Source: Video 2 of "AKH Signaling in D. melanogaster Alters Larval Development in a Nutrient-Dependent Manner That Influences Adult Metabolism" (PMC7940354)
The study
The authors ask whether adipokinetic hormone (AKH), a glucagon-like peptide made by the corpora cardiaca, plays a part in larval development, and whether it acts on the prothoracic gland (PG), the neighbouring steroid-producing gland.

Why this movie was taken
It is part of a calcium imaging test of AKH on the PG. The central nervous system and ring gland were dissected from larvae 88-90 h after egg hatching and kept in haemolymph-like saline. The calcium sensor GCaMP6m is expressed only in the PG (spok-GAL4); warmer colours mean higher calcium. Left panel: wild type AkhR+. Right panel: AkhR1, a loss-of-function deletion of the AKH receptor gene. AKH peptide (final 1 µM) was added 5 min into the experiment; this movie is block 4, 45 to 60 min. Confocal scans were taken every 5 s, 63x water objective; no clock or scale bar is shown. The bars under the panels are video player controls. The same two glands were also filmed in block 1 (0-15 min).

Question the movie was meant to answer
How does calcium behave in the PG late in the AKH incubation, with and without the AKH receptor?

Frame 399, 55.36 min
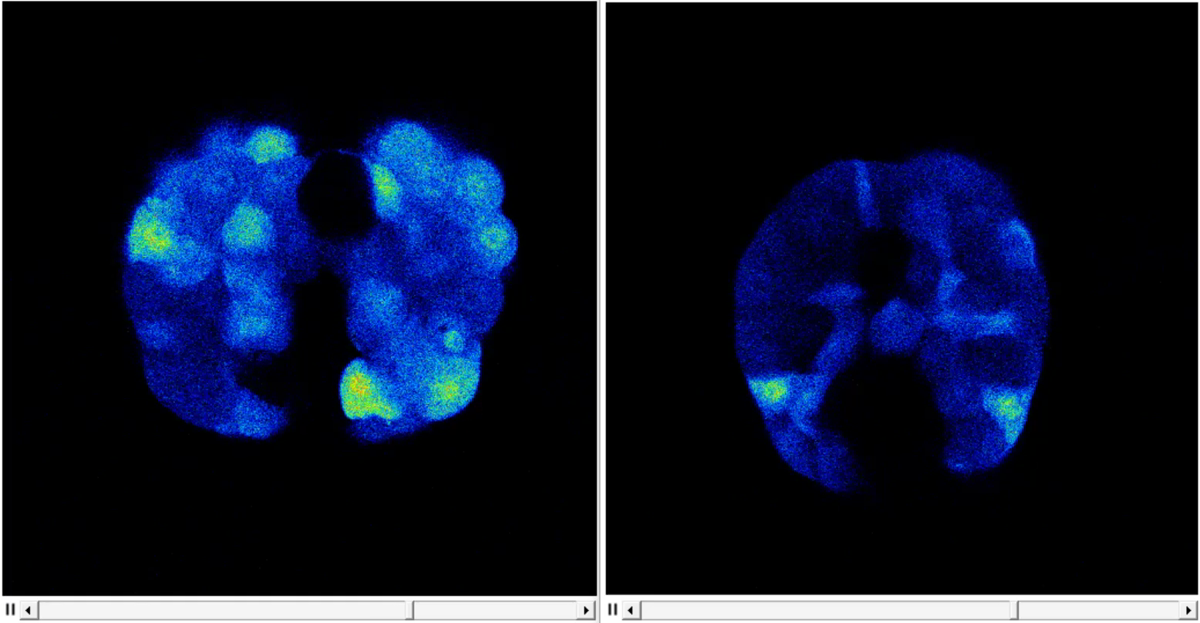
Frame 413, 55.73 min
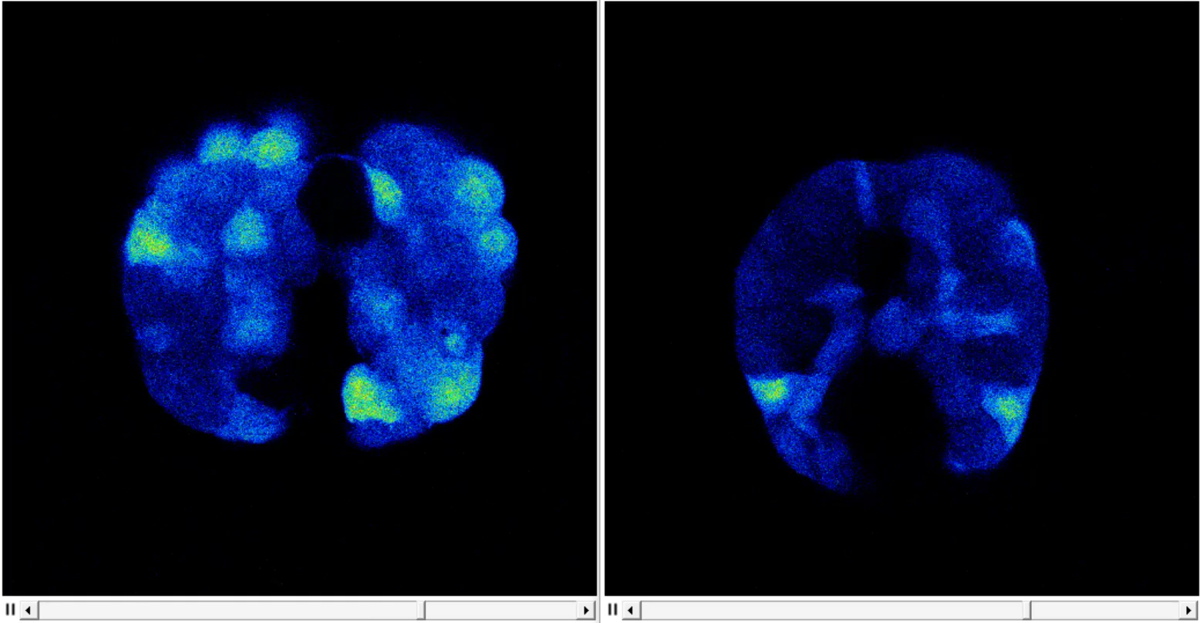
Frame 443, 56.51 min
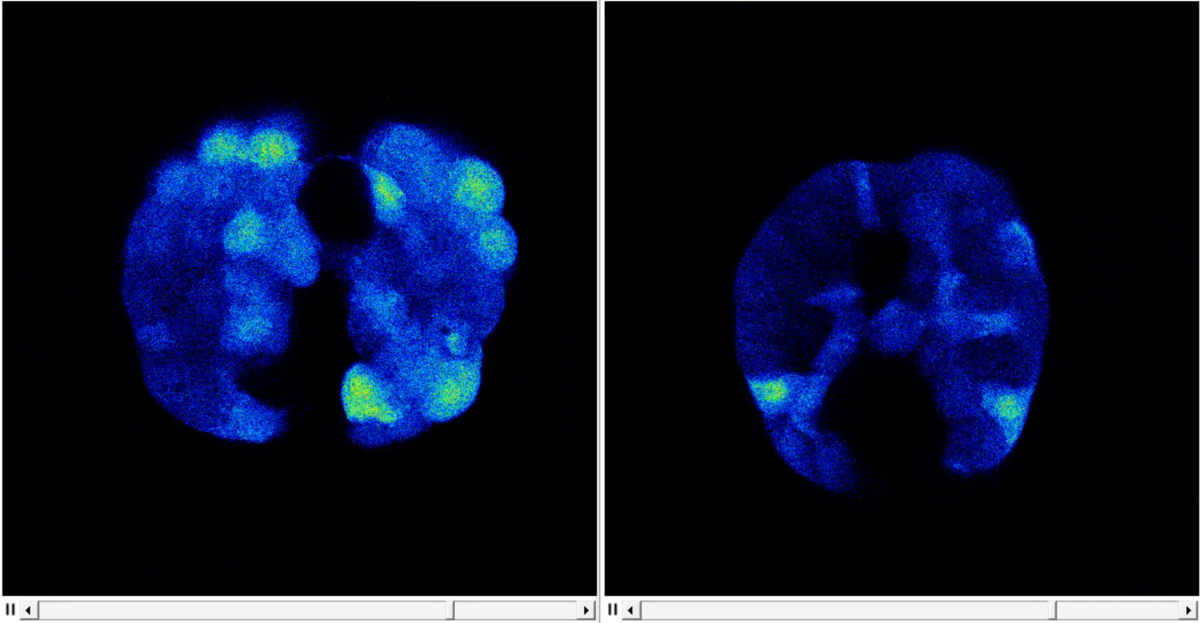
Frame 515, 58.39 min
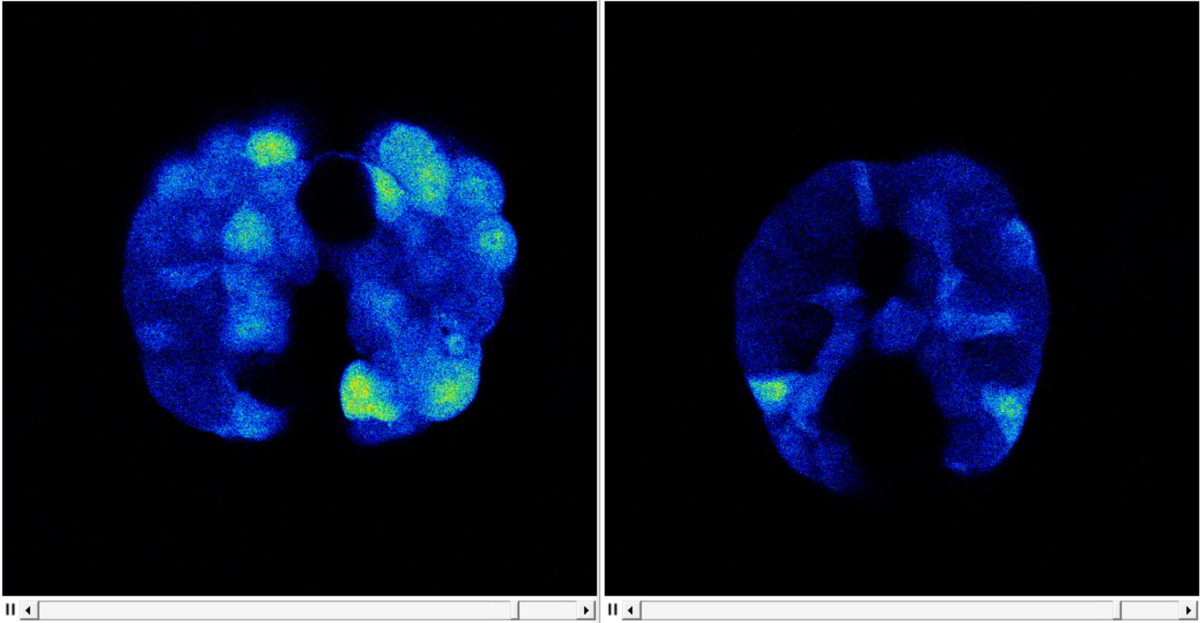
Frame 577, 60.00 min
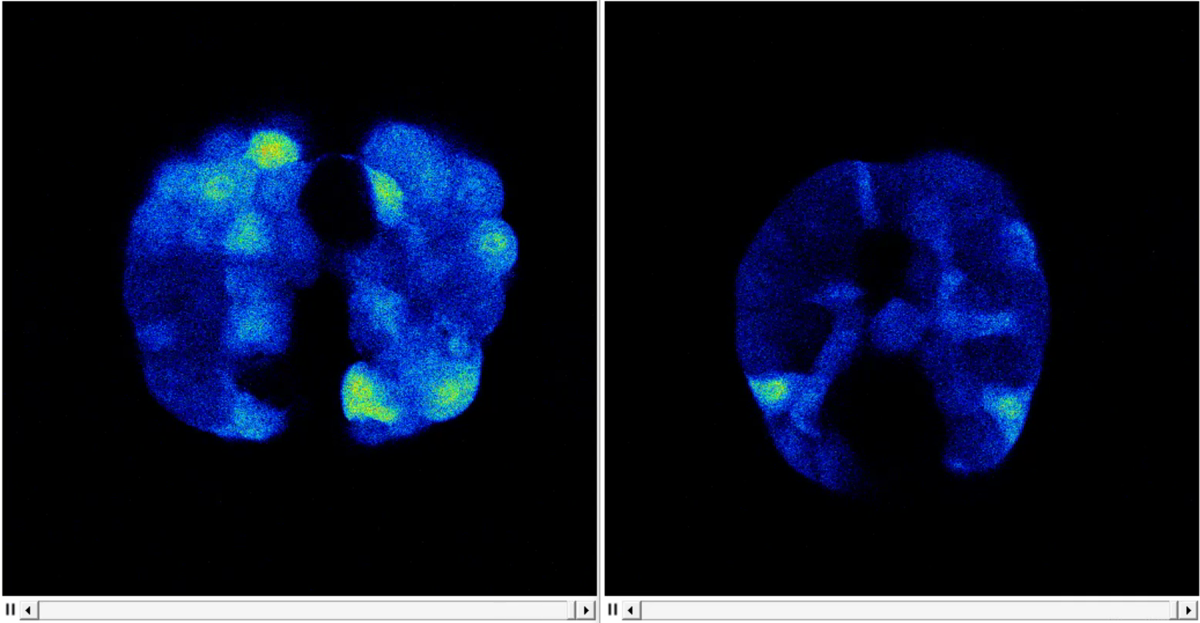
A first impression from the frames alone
A front cell escalates over successive pulses into a sustained plateau, partly in step with a cell across the midline. Seen: the front cell peaks faintly near 56.6 min, more strongly near 57.4 min and very strongly near 58.1-58.2 min. It then jumps again by 58.65 min and stays high for about half a minute. The cavity-bordering cell opposite peaks with it three times but joins only weakly in the last and longest event. Inference: each pulse may sensitise the next through residual calcium, IP3 build-up or store-operated entry, turning brief pulses into a plateau. The changing partnership suggests a common input or weak coupling across the midline. Neither the staircase nor its ending in a plateau is explained by steady AKH.

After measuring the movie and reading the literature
One gland cell's calcium pulses build up
In one hormone-treated fly steroid gland, one front cell gave five calcium pulses that came closer together, grew clearly in two of four steps and ended in a raised state of about 40 seconds, while a cell across the midline peaked within 5 seconds of three of the five; the cause is untested.

What is missing comes first. Whether one pulse sensitises the next, and whether two cells are coupled across the midline, needs calcium-free saline, IP3-receptor, Stim/Orai or Inx2 loss and a no-AKH hour. None is in these movies, so the first reader's mechanism cannot be judged.

The prothoracic gland makes the fly's moulting steroid and releases it in a calcium-dependent way. Late in an AKH incubation, one front cell of one wild-type gland stops being silent and becomes strongly active. I re-measured it from 180 distinct 5 s scans.

The event is real. From a baseline of about 40 colour units the cell peaks at 92 (55.50 min), 83 (56.67), 112 (57.50), 169 (58.17) and 173 (58.67), and stays at or above 150 until 59.25 min. The reader missed the 55.5 min pulse. With it, height grows clearly in only 2 of 4 steps, which random order could give. Troughs rise in 3 of 3 steps and intervals shorten in 3 of 3. A position/focus disturbance near 55 min precedes the growth; afterwards neighbours stay steady and the outline is sharp.

A cell in the opposite lobe peaks within one scan of 3 of the 5 pulses, and rises slowly with the last. Its correlation beats all 164 time shifts. Against that, 6 of its 9 pulses are unmatched, the gap-permutation test gives P=0.13, and neither cell leads consistently. I leave this pairing at even odds.

The simplest reading is small spikes adding on a rising baseline until ordinary large spikes occur. The 'plateau' resembles the glands' usual large spike (53-56 s wide), though at 87 s with the preceding pulse it is broader. It is not a rule: regular cells here and in the TTX gland repeat at nearly constant height, one other spot of 18 climbs, and neither other movie shows a staircase. The TTX gland does show firing spreading between neighbours and cross-lobe coincidences, so coupling is plausible there.

The paper counts spikes per block and shows this cell hot in Fig. 4CII; I found no traces, build-up or cross-lobe timing in the passages, Fig. 4 or Supplementary Fig. 4. The nearest opened result is broad spikes after fast ones in HEK cells lacking STIM1/2. AKH-driven oscillations and Inx2-dependent local waves are known in fat body. The 2015 paper defining PG spikes could not be opened. What is left is one unreplicated example.

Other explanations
1. Chance coincidence of F and M (about 50%). For: 3 of 5 F peaks and 3 of 9 M peaks matched, gap-permutation P=0.13, many possible pairs. Against: waveform correlation beats all 164 shifts, and both cells' largest sharp pulse comes together at 58.08/58.17 min.
2. Irregular spike heights with no build-up (about 25%). For: 2 of 4 rising steps; order P about 0.22; other cells vary too. Against: trough rise and interval shortening, 3 of 3 each.
3. Focus or lateral drift makes the growth (about 5%). For: a gland-wide disturbance at 54.6-55.5 min, overlapping F's first large pulse, and a small sideways step; regressors slightly above null (34% against 32%). Against: growth comes later, neighbours stay steady, sharp outline.
4. M drives F. Against: half-rise order changes, F first by about 9 s once and M first by about 2 s twice, below the 5 s sampling; each also fires without the other.
5. Link to rhythmic cell L1 (200-220 s intervals): its rises near 55.3 and 58.6 min match F's first and last pulses. Against: correlation 0.32, p=0.146.
6. Calcium dysregulation in an ageing explant (about 10%). Against: F falls back from 173 to 87 by 60 min. No no-AKH hour to test it.
Percentages for rivals 2, 3 and 6 compete with the 60% reading; the pairing is a separate question.

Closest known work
Nearest opened: PMC12341962. HEK293 cells lacking STIM1/2 show broad spikes following fast ones, or oscillations on a raised baseline, in one trace; modelled by calcium feedback on IP3. Same single-cell pattern; differs in cell type, and no partner cell. Left as new: one example in a fly PG cell, plus an unproven cross-lobe partner.
PMC7940354 (source, opened in passages): same gland and spikes; counts only.
PMC11696257 (opened): AKH drives oscillations and waves in larval fat body; period about 200 s, dose raises amplitude and frequency, local waves ex vivo need Inx2. Same hormone and receptor, different tissue; no within-cell build-up in the passages read.
PMC4980486 (opened): slow Inx2- and IP3-receptor-dependent waves between wing disc cells; possible coupling mechanism, different tissue.
PMC8103234 (opened): ecdysone review; no PG spike dynamics in the passages read.
PMC4636736 (Yamanaka 2015, the cited spike method): tried, not in the open collection, so it may already show such sequences.

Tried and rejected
Drift, saturation and repeated frames as causes: rejected. Regression on raw levels gave R2 0.71-0.76 for F; its regressors held slow trends and a right-lobe ROI that rises by about 4 units. The high-pass version gave 0.34 against a null of 0.32, so a slight motion contribution remains possible. Half-maximum areas for the two small pulses (1356, 1609) exceed the large ones (854-949), which I read as the low threshold merging neighbours; not used. General rule of growing spikes: not found. M as fixed leader: not supported. One script gave no output and was rewritten.

